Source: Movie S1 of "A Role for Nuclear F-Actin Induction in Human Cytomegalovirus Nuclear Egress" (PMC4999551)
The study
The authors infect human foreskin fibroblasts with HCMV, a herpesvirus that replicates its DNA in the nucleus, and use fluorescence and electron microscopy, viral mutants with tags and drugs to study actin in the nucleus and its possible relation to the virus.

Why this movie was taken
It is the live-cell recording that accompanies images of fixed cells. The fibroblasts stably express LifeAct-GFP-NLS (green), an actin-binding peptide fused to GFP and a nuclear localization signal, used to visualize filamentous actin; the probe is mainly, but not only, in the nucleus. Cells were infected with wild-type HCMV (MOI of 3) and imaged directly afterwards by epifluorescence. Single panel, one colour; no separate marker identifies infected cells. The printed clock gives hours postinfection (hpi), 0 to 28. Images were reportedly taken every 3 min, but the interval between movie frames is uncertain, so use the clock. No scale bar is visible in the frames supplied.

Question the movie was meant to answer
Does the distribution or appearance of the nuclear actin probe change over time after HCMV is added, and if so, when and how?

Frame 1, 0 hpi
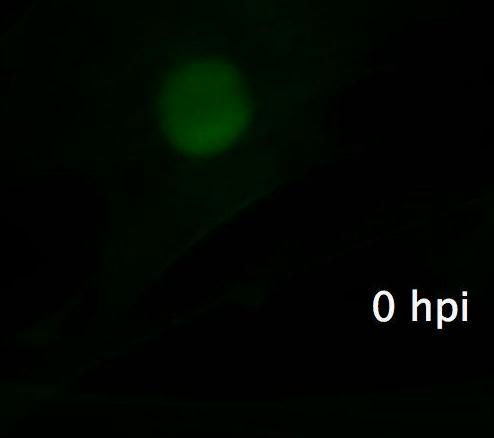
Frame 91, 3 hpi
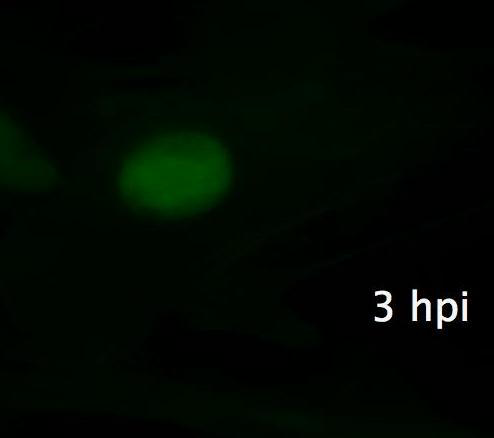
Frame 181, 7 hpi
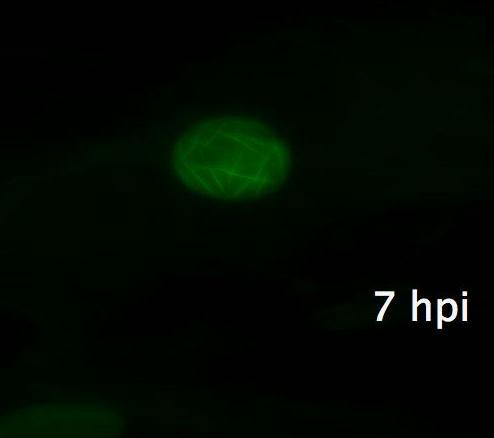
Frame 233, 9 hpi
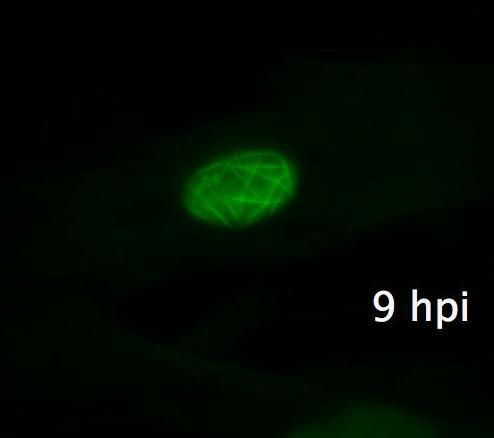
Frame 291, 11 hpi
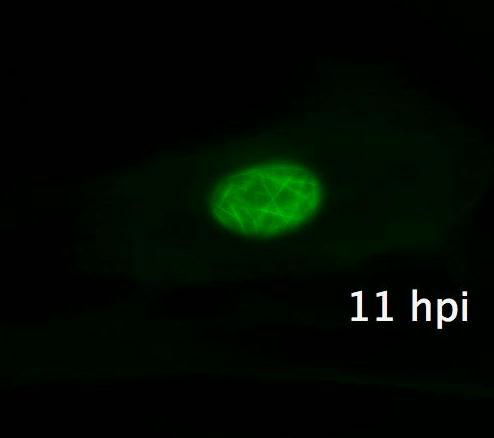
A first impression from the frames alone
The first filaments look rooted at the nuclear edge, in fans and V shapes. Seen: the probe is smooth at about 4 hpi. At about 5 hpi faint lines appear near the nuclear margin, and by 6-7 hpi short lines form a zigzag fan whose ends meet at or near the edge, beneath a longer filament. Part of the fan lasts for hours. Known: emerin at the inner nuclear membrane caps actin pointed ends, and lamins bind actin in vitro. Inference: an early viral or stress signal may activate nucleators or anchors at the envelope, so that the network grows inward. That would also explain why it turns with the nucleus. In projection, filaments lying on the curved nuclear surface could also seem to start at the edge.

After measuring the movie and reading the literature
Nuclear actin lines reach the centre last
In one fibroblast nucleus filmed after cytomegalovirus was added, actin lines appear across the outer parts of the nucleus from about 4-5 hours and in its centre only about 3 hours later, but the film cannot show that any line starts at the nuclear envelope.

The question is where the nuclear actin network begins. What speaks against the envelope comes first. Of four lines traced, one clearly spreads inward, and even that is first seen 9-13 pixels inside the outline. The long line starts well inside; two merge with the bright rim and cannot be judged. Line ends lie nearer the edge than nuclear area predicts, but compared with points on the same lines only 3 of 15 tests fall below 0.05. A marker of the envelope, 3D imaging at onset and further nuclei are all missing.

What is seen, in one nucleus of one: the probe is smooth at first, faint oblique strokes appear at about frames 119-131, and by 147-181 they form a zigzag fan beneath a longer line, still there at 205.

After registration I measured line signal by distance from the edge. The centre is last in four of four measures, at frames 191-195, against 121-159 for the outer rings. The outer rings themselves have no robust order: the outermost is not first in two of four measures, and with all ridges two of eight sectors run the other way. So my first reading, a steady outside-in progression, was too broad. Artificial lines added to earlier frames were recovered about equally in all rings, so brightness in the middle does not hide filaments. Focus remains a concern: the nucleus changes shape or focus just as lines appear, and the rim signal had been drifting up earlier.

Two ordinary readings compete with an envelope origin: filaments avoiding a dense centre or nucleolus, and surface filaments seen in projection. Movie S2, rebuilt in 3D, shows bundles that follow the nuclear volume and not a thin shell. That is one fixed nucleus at 24 hpi and cannot show origin.

The source paper reports onset near 6 hpi, bundles throughout the volume and late filaments near the rim. I found nothing in its text or in Figures 1-4 on where the first filaments arise. Supplementary figures were unavailable. Growth from the inner nuclear membrane is published for calcium-triggered filaments through INF2 and SUN2, without emerin. What remains new is modest: a slow, centre-last appearance in one nucleus after virus addition.

Cause and mechanism are untested. I put envelope nucleation at 30%. Fast 3D imaging with a lamin marker would decide.

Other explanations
1. Projection: filaments near the top or bottom surface seem to begin at the edge. For: widefield; points spread evenly on a flat ellipsoid surface put 26-34% within 10 px of the edge, even in volume 16%. Against: observed fractions are often higher; 24 hpi bundles fill the volume. 40% as the main reason for the fan shapes.
2. Central exclusion by a nucleolus or dense chromatin, with no envelope origin. For: dark central patches that lines go around; the order is robust only for the centre. Against: no DNA or nucleolar marker; lines cross there later. 50%; can coexist with rival 1.
3. Focus or flattening reveals existing filaments. For: area and centre-to-rim brightness change at frames 121-151. Against: the larger nucleus at frames 21-61 shows no lines, and contrast keeps rising. 20%.
4. Compression or rim filtering. For: blocks and a bright rim in filtered views. Against: oblique lines persist and move with the nucleus. Below 5% for the fan, but it limits placement of outer ends.
5. Cytoplasmic actin cap. For: probe is partly cytoplasmic. Against: lines stop at the nuclear outline and the paper shows filaments in confocal sections. 5%.
6. Not caused by virus. For: no infection marker; 7% of mock cells had a network (Fig. 1 row ii). Against: 88-92% of infected cells had filaments at 8 and 24 hpi. 10%.

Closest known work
Nearest: PMC6872576 (passages opened). Calcium signals make linear nuclear filaments that elongate from the inner nuclear membrane, needing INF2, with a lamin marker, in NIH3T3 cells. Same: membrane-to-interior growth, the proposed mechanism. Different: starts in about 16 s and gone within about 2 min, no virus. Left as new: only the hours-long, centre-last appearance in one nucleus after HCMV addition.
PMC11549082 (passages opened): SUN2 with INF2, and not emerin, is required for the calcium response; weakens emerin as first candidate.
PMC509406 (passages opened): emerin binds pointed ends in vitro and a cortical network is proposed; no live fans.
PMC8949324 (passages opened): HCMV capsids, myosin Va and the egress complex; the passages read do not address filament origin.
PMC4577826 (abstract only): DNA damage filaments by Formin-2 and Spire, nucleoplasmic and nucleolus-associated.

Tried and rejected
First registration and first ridge script failed and were rerun. Rejected: endpoint enrichment as proof of rooting; a stepwise edge-to-centre wave, because ring order changes with the measure and sectors disagree. A sector test without rim-parallel ridges was too weak to decide. Central values at 25-50% of the frame-181 reference are meaningless because the centre had not risen by then. The low-threshold S2 hull contains ghosts, so higher thresholds and simulated controls were used. Neighbouring nuclei are dim, partly hidden or of unknown infection state and were given little weight.

